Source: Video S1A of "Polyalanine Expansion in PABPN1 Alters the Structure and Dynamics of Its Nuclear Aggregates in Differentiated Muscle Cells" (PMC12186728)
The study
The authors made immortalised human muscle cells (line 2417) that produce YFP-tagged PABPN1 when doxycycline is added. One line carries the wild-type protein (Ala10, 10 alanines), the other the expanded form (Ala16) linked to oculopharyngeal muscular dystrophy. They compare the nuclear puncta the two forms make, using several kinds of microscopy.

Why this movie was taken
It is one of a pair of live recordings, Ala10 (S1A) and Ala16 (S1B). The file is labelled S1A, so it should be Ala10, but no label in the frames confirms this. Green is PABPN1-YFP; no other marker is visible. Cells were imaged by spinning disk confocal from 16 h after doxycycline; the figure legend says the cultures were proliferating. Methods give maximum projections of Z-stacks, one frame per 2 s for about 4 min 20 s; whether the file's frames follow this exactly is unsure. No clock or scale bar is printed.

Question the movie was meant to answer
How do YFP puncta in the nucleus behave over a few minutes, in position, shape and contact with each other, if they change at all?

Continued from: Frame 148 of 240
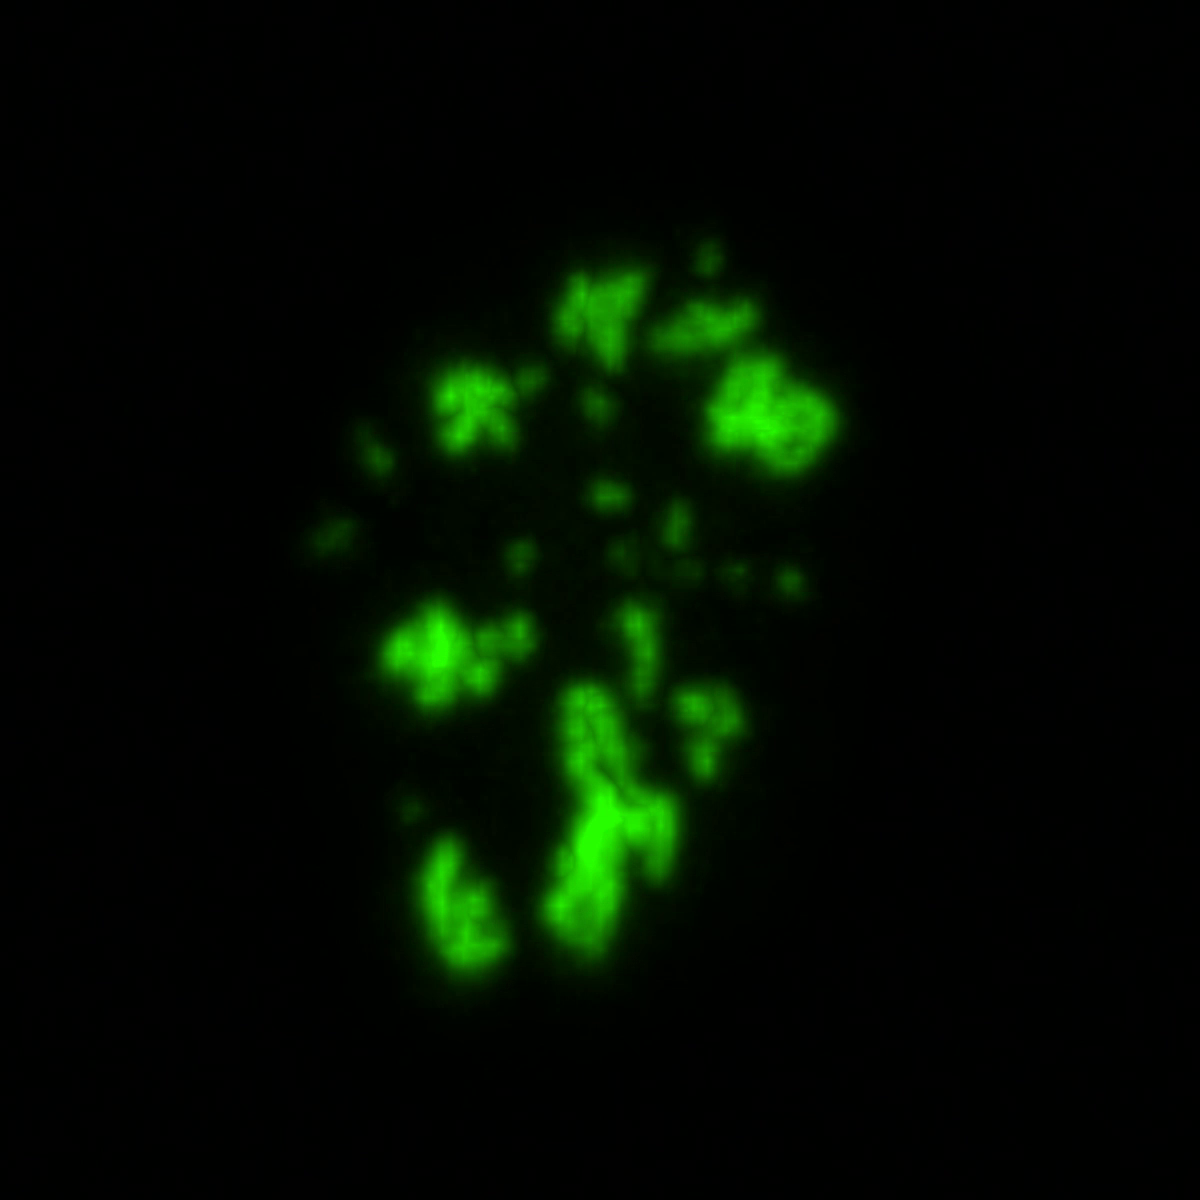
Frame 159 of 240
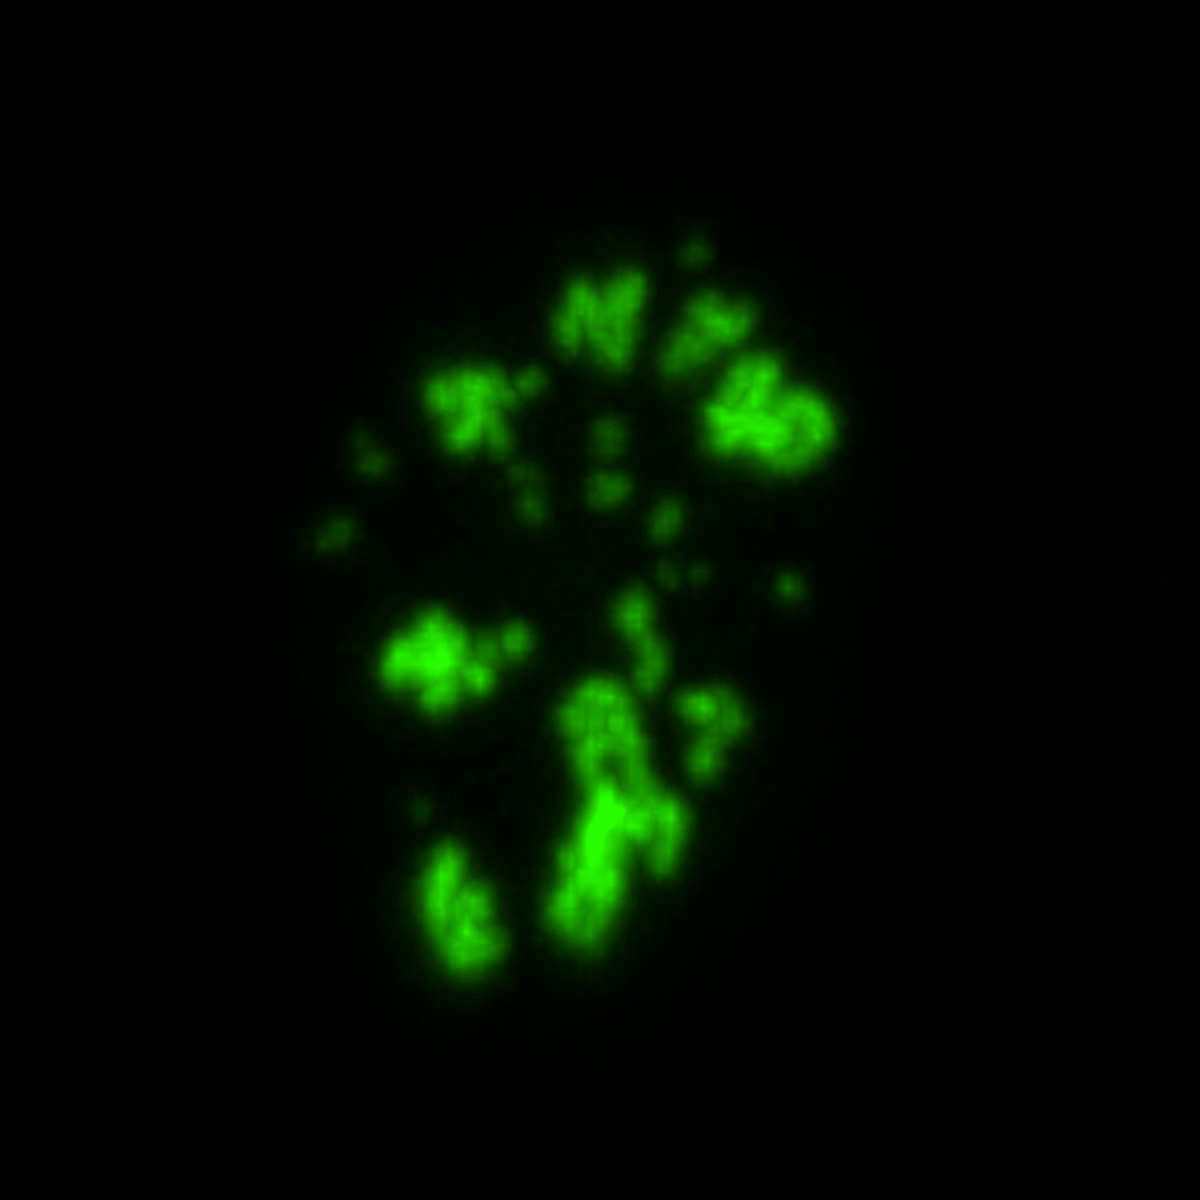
The big lobed PABPN1 cluster at the nuclear edge keeps the compact outline it has taken on: its notch flickers but stays shallow, about half as deep as when it gaped most. Partial merging of its lobes in a viscous material could do this, and so could lobes that turned over one another in depth and stayed there. A faint boundary between the lobes remains, so coalescence is not complete, if it is happening.

Other clusters flex on their own schedules. The branched cluster's upper part stays slim, then broadens into an arch around a pore just above the trunk, while its junctions hold. The curved body kinks into two offset segments joined by a narrow neck, and the cleft in the cluster nearest one pole deepens again. This lack of synchrony points to local forces and flexible internal links rather than rotation of the whole nucleus.

Roamers still exchange partners: a faint one pairs with another and both travel toward the X-shaped cluster without entering it. Its resident punctum stays at the arm, still distinct.

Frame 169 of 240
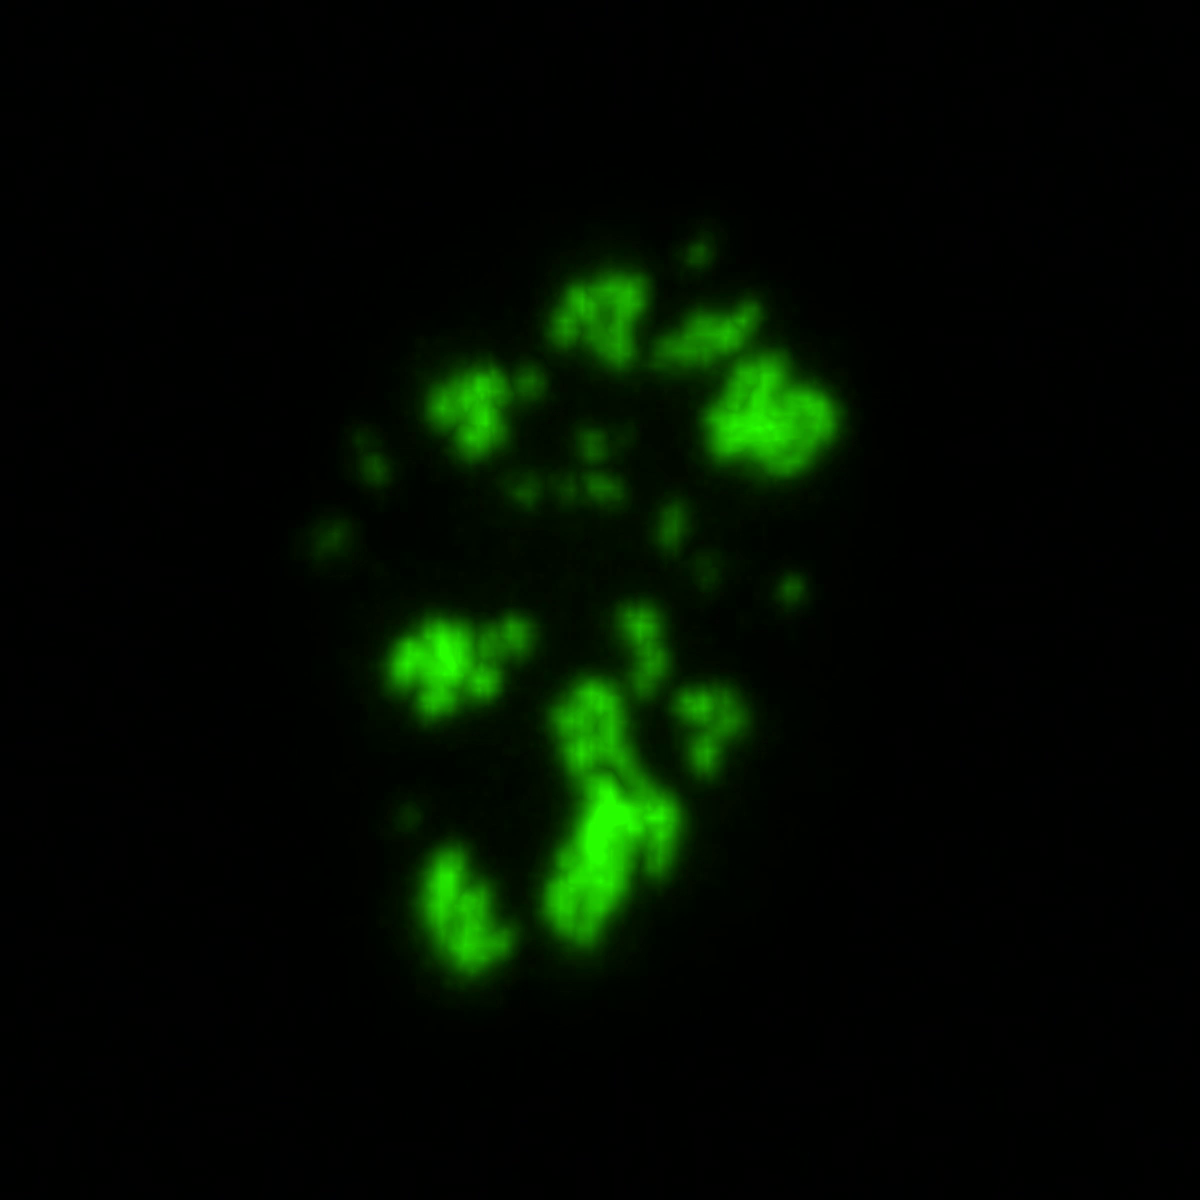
The smaller PABPN1 bodies show that apparent merging can be undone within seconds. The roamer poleward of the oval punctum vanishes as a separate body while the oval broadens, as if the two had joined, but several distinct puncta surround the oval again a few frames later. Individual identities are lost in the crowd, yet this fits brief contact or overlap in depth better than fusion. The rod again keeps its place.

The big lobed cluster at the nuclear edge stays compact with a shallow, slightly flickering notch, so its change has now lasted for many seconds; slow viscous relaxation or a lasting turn in depth would both fit. In the branched cluster, the pore gives way to a curved slit between the slimming upper part and the trunk, while a thin strand still links that part to the side arm. Subunits probably hinge on these remaining links. The two-lobed body near one pole lengthens and swings, while the cluster nearest that pole bridges its cleft.

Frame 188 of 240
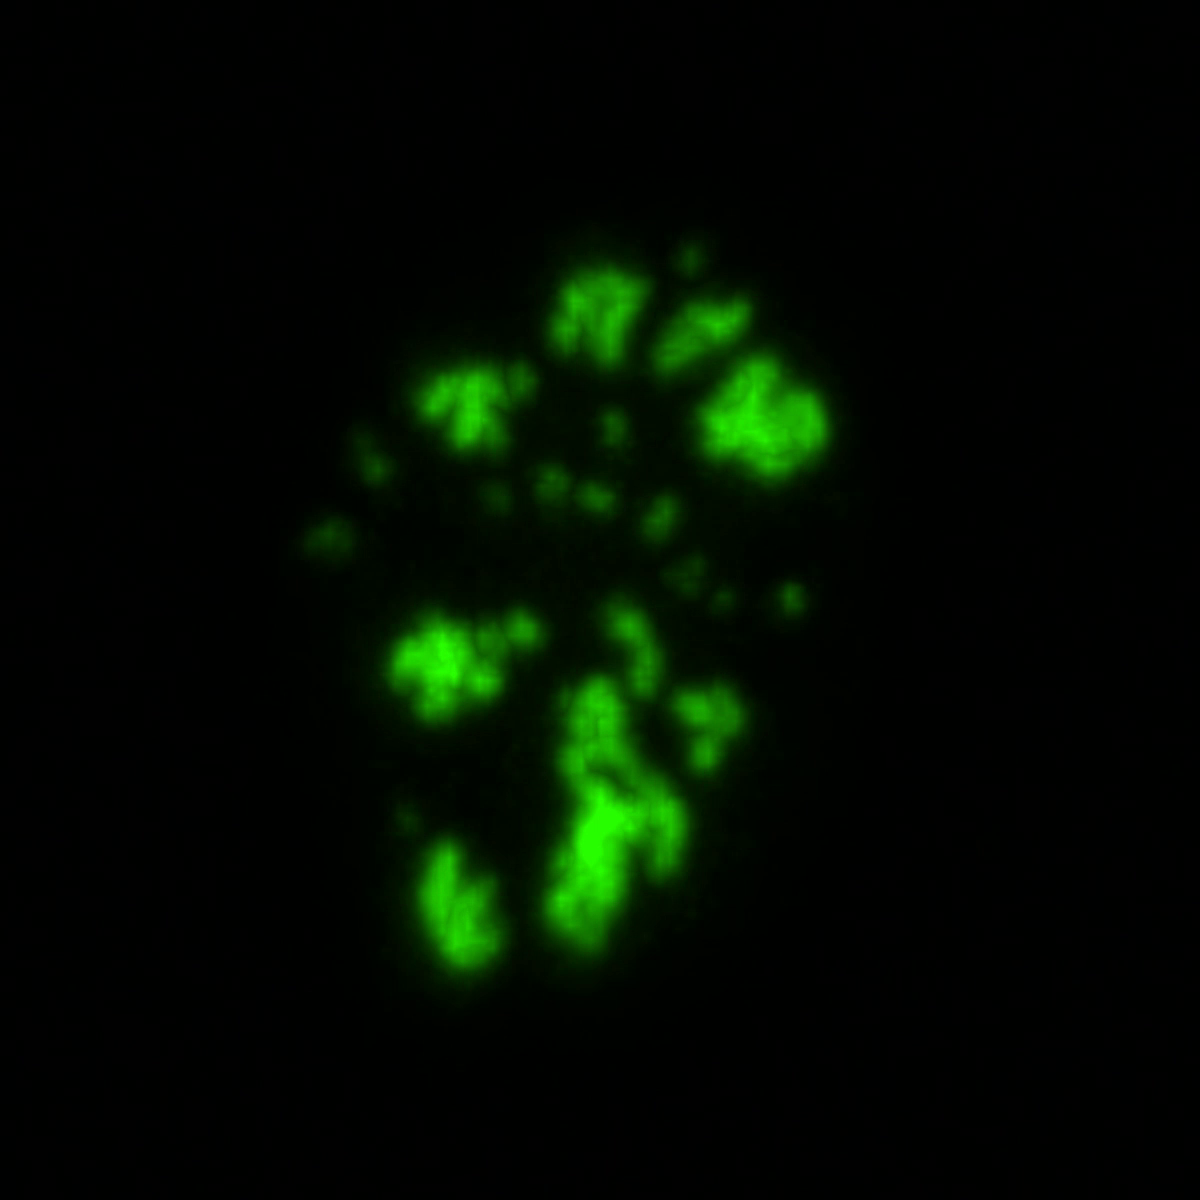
The PABPN1 puncta give a clean test of merging, and again it does not hold. The oval punctum and a roamer on its poleward side close up into one broad, lumpy body, then within a few frames they stack with a seam between them, and finally the roamer stands well clear. Brief contact or overlap in depth explains this better than fusion. A faint pair roams the pocket bounded by the rod, the curved body and an edge punctum; one reaches the curved body's tip and comes away, while the rod only tilts in place.

The clusters keep hinging about lasting links. In the branched cluster, the slit between upper part and trunk widens into a pore while the strand to the side arm persists. The cluster nearest one pole reopens its cleft, and the side chain's end bead packs in and then extends again. The big lobed cluster stays fairly compact with a shallow notch, so slow viscous relaxation there remains possible, but unproven.

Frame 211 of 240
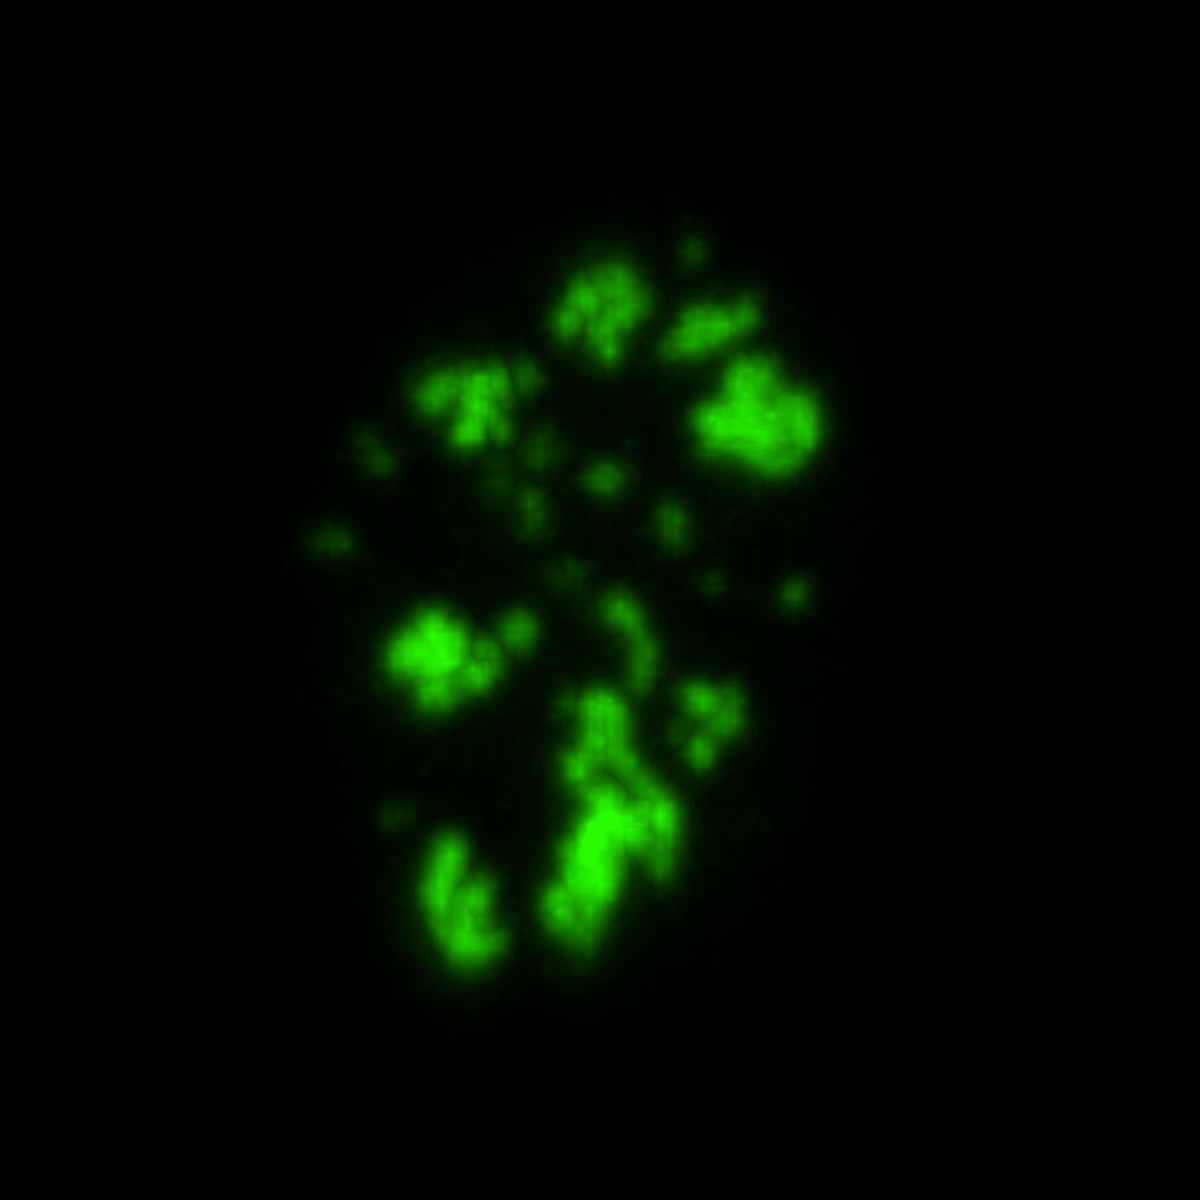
The curved PABPN1 body behaves like a flexible arm on a pivot. Its end next to the branched cluster stays near its place while the free end bends over into a hook toward the side chain, straightens within a few frames, hooks again and partly unbends. Such repeated reversal suggests random nuclear forces acting on a compliant body held at one end, rather than relaxation by surface tension. A stiff hook turning in depth could look similar.

The faint pair in the pocket beside the rod parts. One member stays there, confined between the rod and an edge punctum, while the other appears to move to the curved body's tip and beyond it into the central nucleus, though its path is briefly lost. Another visits the side chain's end bead without lasting capture. The oval punctum again sheds a partner that had stacked against it, and the punctum at the branched cluster's flank is distinct again for part of the interval.

The big lobed cluster keeps its compact outline and shallow notch, so slow relaxation there remains possible. The branched cluster's slit persists, and its junctions hold.

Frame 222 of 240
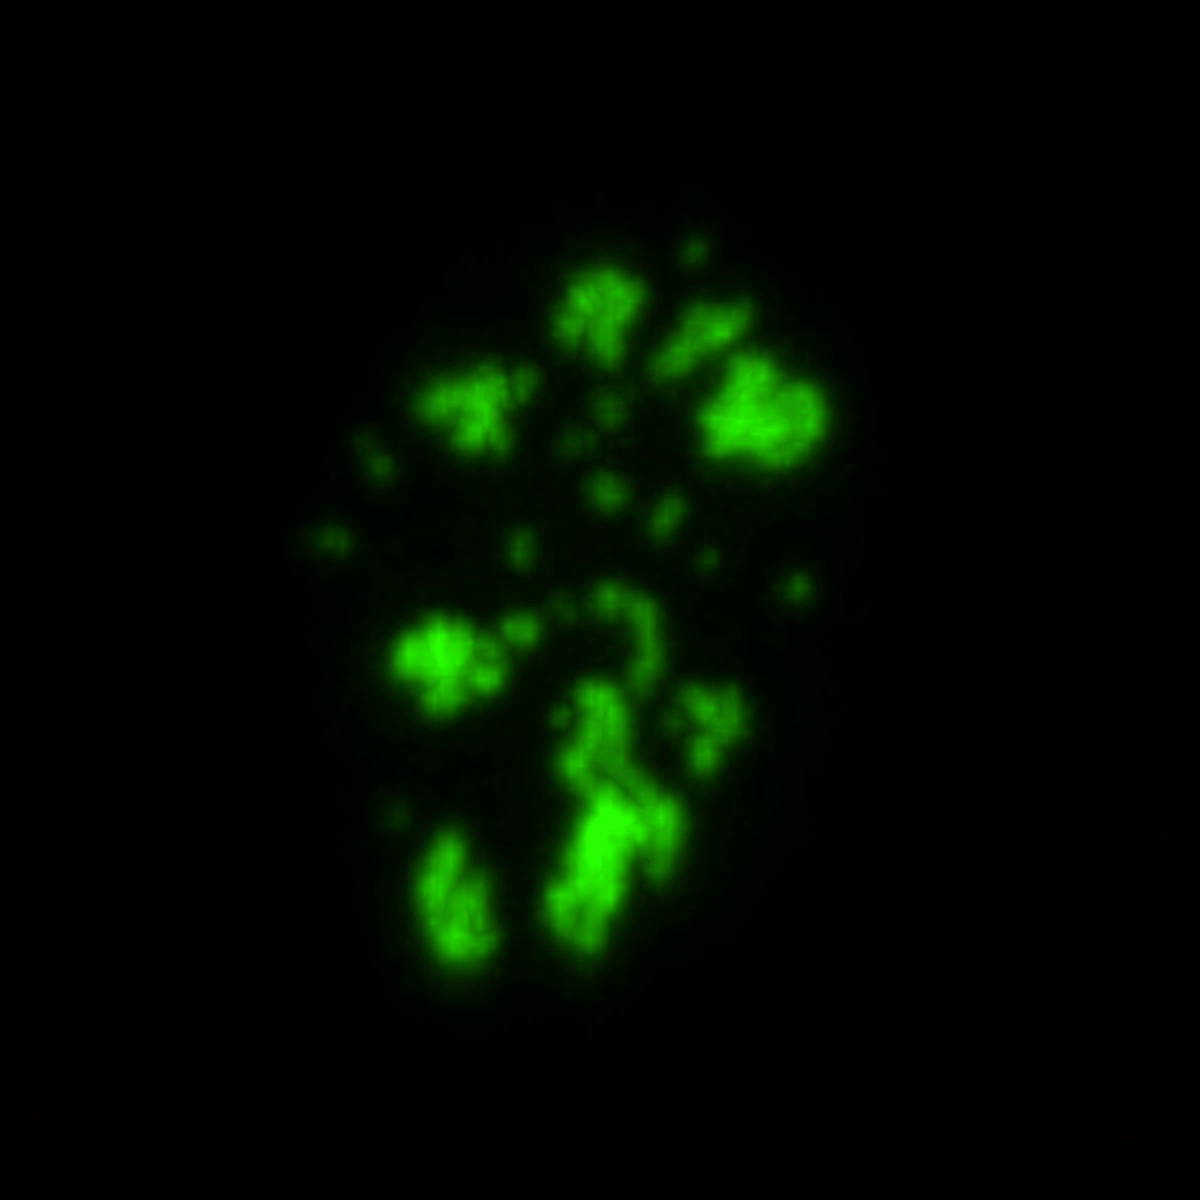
The roaming PABPN1 puncta seem to merge and separate again. Several faint roamers line up beside a leg of the X-shaped cluster, then split into two groups that tighten into what look like two single puncta, one near that cluster and one beside the oval punctum. Within a few frames each resolves into a pair again, and the pairs part. Close packing or overlap in depth had probably hidden individuals, which argues against fusion, although a fast roamer recorded in several planes of one stack could also look like a pair. The oval stays put, while the rod tilts in place.

The curved body's free end hooks strongly toward the side chain and lengthens as the faint punctum near its tip is lost from view; later the hook shortens and a separate punctum stands beside it. Some of the bending I reported earlier may therefore have been a roamer resting on the tip, but the persisting hook shows real flexibility.

The cluster nearest the pole fills its cleft, while the big lobed cluster keeps its compact outline. The punctum at the branched cluster's flank sharpens, and another faint one becomes clear between that cluster and its neighbour. It may have arrived from another depth, since no path to it is visible.

